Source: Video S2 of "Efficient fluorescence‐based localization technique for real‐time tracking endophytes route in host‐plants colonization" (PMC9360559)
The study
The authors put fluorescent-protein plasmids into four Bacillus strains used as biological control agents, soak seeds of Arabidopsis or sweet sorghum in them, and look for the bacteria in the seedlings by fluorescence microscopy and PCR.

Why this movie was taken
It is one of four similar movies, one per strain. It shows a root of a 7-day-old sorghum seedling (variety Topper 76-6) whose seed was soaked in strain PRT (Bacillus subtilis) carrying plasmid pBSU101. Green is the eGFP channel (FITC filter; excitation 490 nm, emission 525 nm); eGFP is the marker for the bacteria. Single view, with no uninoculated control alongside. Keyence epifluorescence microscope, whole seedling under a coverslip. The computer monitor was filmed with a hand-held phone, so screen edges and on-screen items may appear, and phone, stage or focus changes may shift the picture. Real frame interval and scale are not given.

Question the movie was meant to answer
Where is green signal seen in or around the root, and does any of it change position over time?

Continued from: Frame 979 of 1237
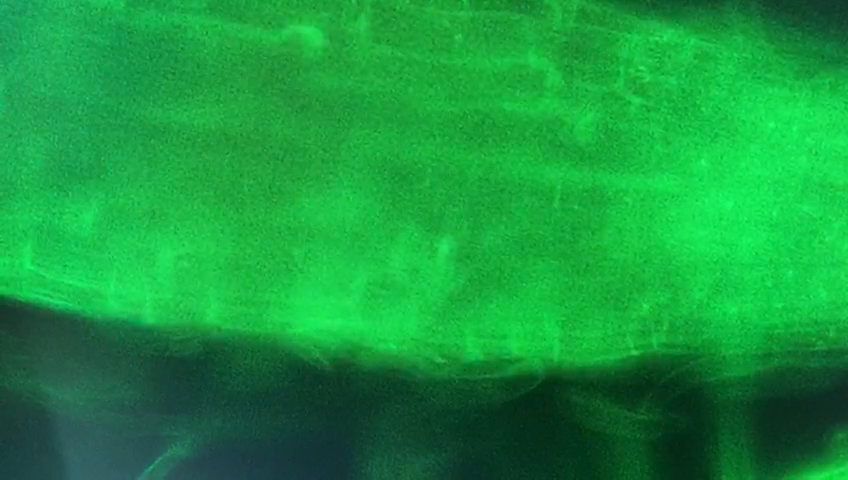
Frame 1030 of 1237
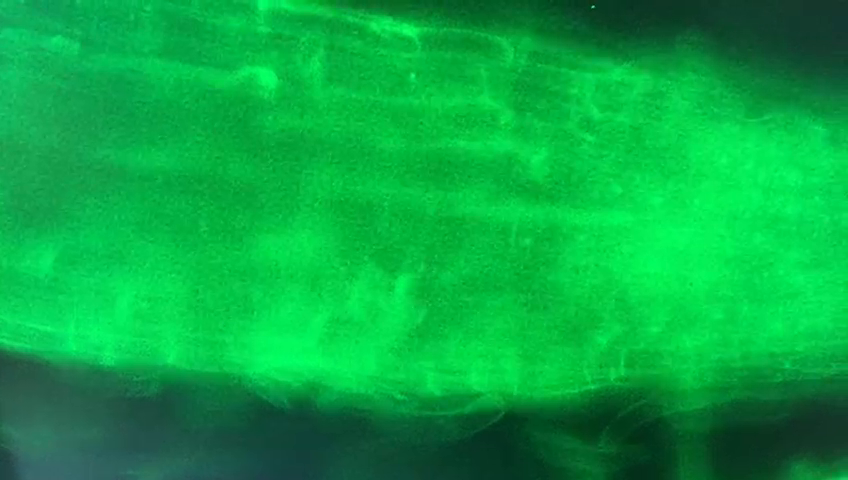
The root and its candidate bacteria show no growth or independent movement. The tiny speck in the upper files, the clump ending a long wall and the cross walls all shift together as the view moves, and a small change of focus near frame 1025 only redraws them. The tissue also brightens quickly, walls and diffuse glow alike, so this is probably camera adjustment rather than eGFP production.

The upper flank now shows more of its outer cells: long, brick-like epidermal or outer cortical cells whose bright walls enclose dimmer interiors, as expected of vacuolated cells. The speck lies between these walls, apparently over one cell's interior. A lone *B. subtilis* or small cluster, a plastid or a deposit on the facing wall could sit there; a two-dimensional view cannot show whether it is inside.

Toward the tip, the small curved outlines form a mesh, perhaps short surface or cap cells rather than only folded ones. The brightest flank patch merges with curved walls, favouring wall overlap over a bacterial colony. A point in the medium is back in view where the earlier speck lay beside this flank, with the same size and tint, so it is probably the same stationary object and not a swimmer.

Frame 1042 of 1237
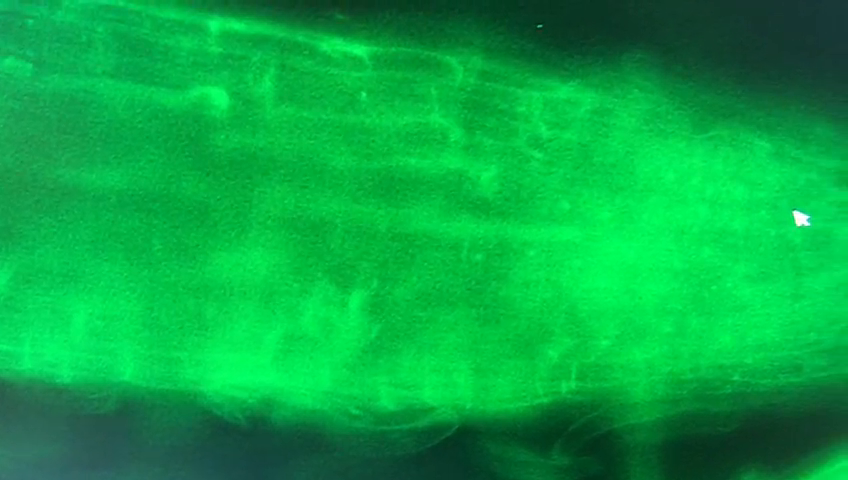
The root and its candidate bacteria are seen in one unchanged microscope picture, so their stillness says nothing about motility. The tiny speck over an upper-file cell, the cross walls and the point in the medium shift together, and once the pointer is in view it moves with them, so the phone is moving. The point in the medium could equally be a mark on the monitor, so it cannot be counted as an attached or settled *B. subtilis*.

The clump at the end of a long wall now looks less bacterial. The wall runs smoothly into its rounded, hooked end, and another cell file nearer the tip ends in a similar, fainter thickening. Repetition where cells meet end to end suggests folded or overlapping end walls, perhaps with phenolics, although bacteria can also lodge at such corners. The flank epidermal or outer cortical cells keep dim interiors, with no resolved rods.

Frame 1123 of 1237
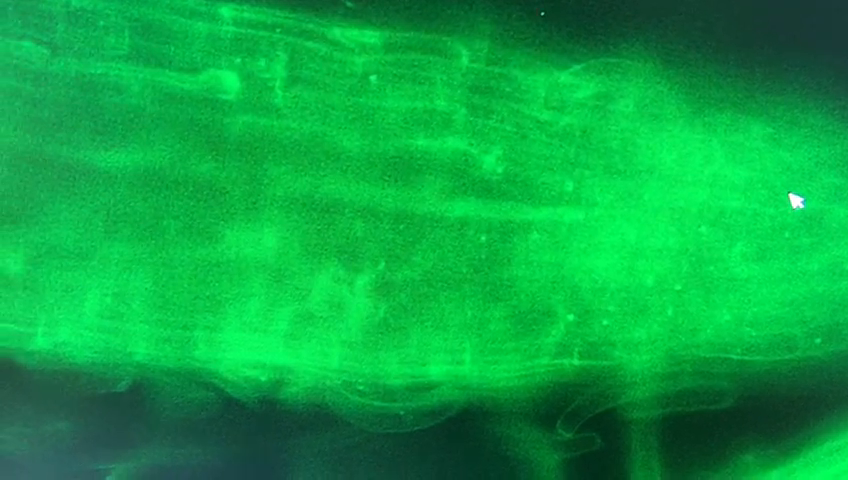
The root is again being focused through. After a stretch where walls and haze dim together, probably from camera exposure, the picture renewed near frame 1093 is at another plane: the puncta near the lower flank and across the tip reappear while the long central wall sharpens. Most return to their earlier layout, which supports held *B. subtilis*, plant deposits or plastids over swimmers. The creeping punctum is the exception. It returns about half a hair's width shootward of its starting place and slightly nearer the lower flank, continuing the same slow drift.

Hair outlines beside the lower flank sharpen with the puncta, keeping thin bright walls, rounded ends and dim interiors, so these hairs and puncta probably lie at similar depths. That keeps a surface or outer-cell position plausible, but no puncta visibly line the hairs. The speck in the upper files also becomes clearer without moving.

Near the upper tip flank, the mesh resolves into a smooth, bulging outline, favouring a folded hair or loosening surface cell over short cap cells. The point in the medium stays compact through refocusing, making a screen mark likelier than a bacterium.

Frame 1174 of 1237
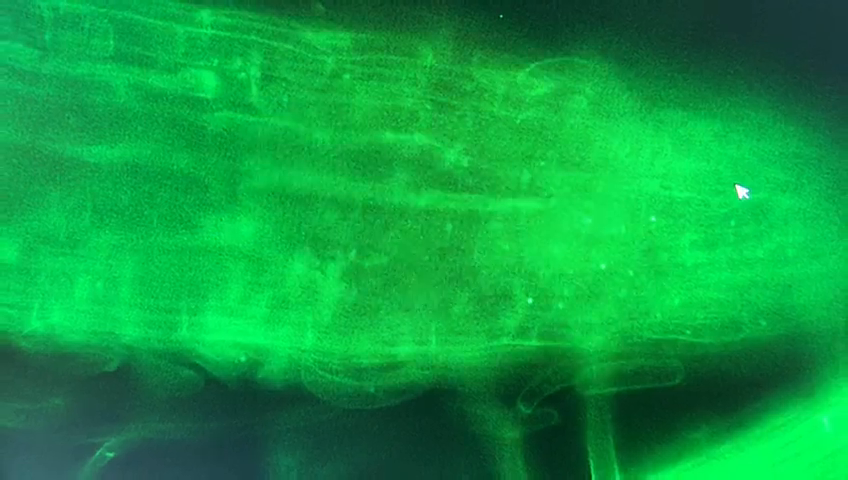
The root is being viewed at another depth, with no growth or bacterial movement. Its layout holds as the view drifts, then a late refocus sharpens the crossing hair, the closed-ended hair beside it and an older-flank hair. Several puncta in the tip stay in place and become compact, including the comma-shaped one near the lower flank. The speck in the upper files fades and the clump at the wall's end loses its hooked form, so those two probably lie at a different depth.

One punctum farther along the tip's lower flank instead spreads into a small open curve, probably from defocus. The puncta therefore occupy more than one depth, which corrects my treating them as a single layer with the hairs. Scattered *B. subtilis* on and between outer cells could be layered like this, but so could plastids or phenolic deposits in successive cells.

Both hairs keep dim interiors without resolved rods. The outline on the upper tip flank now forms a clearer rounded loop, favouring a folded hair or a loosening surface cell.

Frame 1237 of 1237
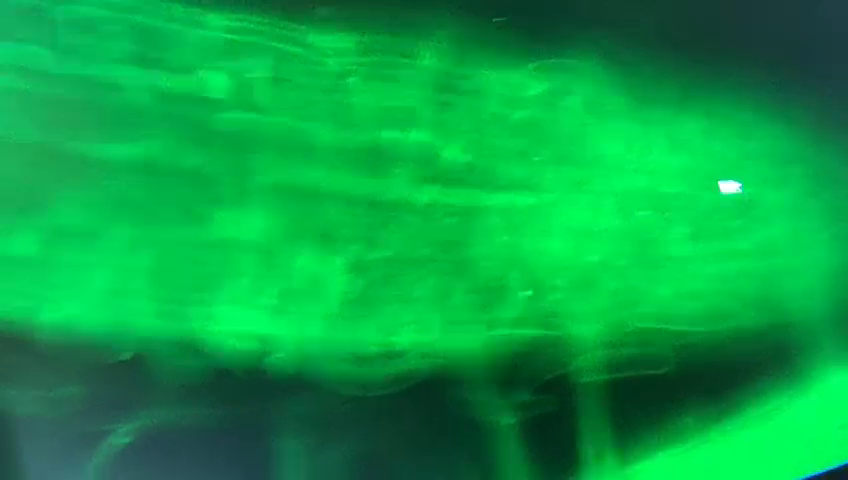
The root and its candidate bacteria hold still to the end, but for most of this interval they are seen in one unchanged microscope picture. The tip puncta, the closed-ended hair and the flank walls keep their spacing from each other and from the on-screen pointer, so stage and focus were not touched. Lack of jitter within one picture is no test of motility; the more useful result is that the layout survives the renewal near frame 1230.

In the last frame the puncta become short streaks, but the pointer smears the same way, so this is phone motion, not bacteria swimming or taking rod shape.

Across the movie, signal lies mainly in walls and diffuse tissue glow, probably with much plant autofluorescence, plus scattered puncta at several depths near the tip. Most are fixed. One has crept shootward by a little over half a hair's width, faster early than late, while the walls and most neighbours stayed put. This is slow drift, as of a bacterium or particle in mucilage or a plastid in a cell, not swimming. Hair interiors stay dim. The puncta remain the best bacterial candidates, but neither their identity nor entry into living cells is shown; an uninoculated root and higher-resolution optical sections would be needed.

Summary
A sorghum root grows from its tip, where dividing cells elongate, become vacuolated and later form hairs; shed cells and mucilage can hold seed-applied bacilli. No growth, cell shedding or swimming is visible here, and the elapsed time is unknown. The microscope picture on the monitor is renewed only about every 67 frames, so the root is sampled roughly twenty times and everything is frozen in between. At the tip (frames 1–139), scattered puncta lie over diffusely glowing tissue. Moving shootward (frames 199–400) shows long files of cells with bright walls and mostly dim interiors, consistent with large vacuoles and wall fluorescence. Back at the tip (frames 460–538), most puncta keep their arrangement, but one has crept shootward. Refocusing in single steps (frames 688–1162) makes puncta, hairs and walls fade and return, placing puncta at several depths; phone movement and exposure explain the other changes. The puncta may be *B. subtilis* held in mucilage or between cells, but plastids and wall deposits fit too.

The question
The movie answers this partly. Signal lies in cell walls, in diffuse tissue glow and some brighter cell-sized blocks, and in scattered puncta near the tip (frames 1, 250 and 523). Hair interiors stay dim. Most puncta keep their layout after the view returns (460–538) and after refocusing (820–823, 1123); their disappearance by 979 is defocus. One tip punctum does change position: measured against the walls and its neighbours it moves shootward in small steps at the picture renewals, about a tenth of a hair's width by 118, a third by 460 and a little over half by 1174. That is slow drift, not swimming, and its identity is unknown. Fast swimmers could be missed, because each picture is separated from the next. The movie does not show which signal is eGFP: no uninoculated root is included, the companion movies of other strains show similar wall glow, and entry into cells is not resolved.

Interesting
1. One punctum creeps alone while most neighbours stay fixed (frames 1–199, 460, 1123), faster early than late. It could be a bacterium or particle carried in mucilage or settling liquid, or a plastid shifting in a living cell. I am confident that it moves relative to the walls, not that it is bacterial. Faster, timed imaging with a wall stain, and the same measurement in uninoculated roots, would test this.

2. Fixed puncta occur at several depths near the tip and are fewer in older tissue. They could be bacteria on or between outer cells, or plastids or deposits. Sorghum roots grown without added silicon form green-fluorescing lignin spots in the endodermis (PMC11021652), although these were studied far behind the tip. Confidence is low on identity. Confocal stacks, spectral unmixing and plasmid-free controls would help.

3. One sharply rectangular block (frame 523) and blocks along the flank are brighter than neighbouring cells. Individual cells may differ in phenolics, cytoplasm or viability, or layers may overlap. Confidence is moderate that plant-cell boundaries shape the block, low on cause. Propidium iodide, emission spectra and optical sections would help.

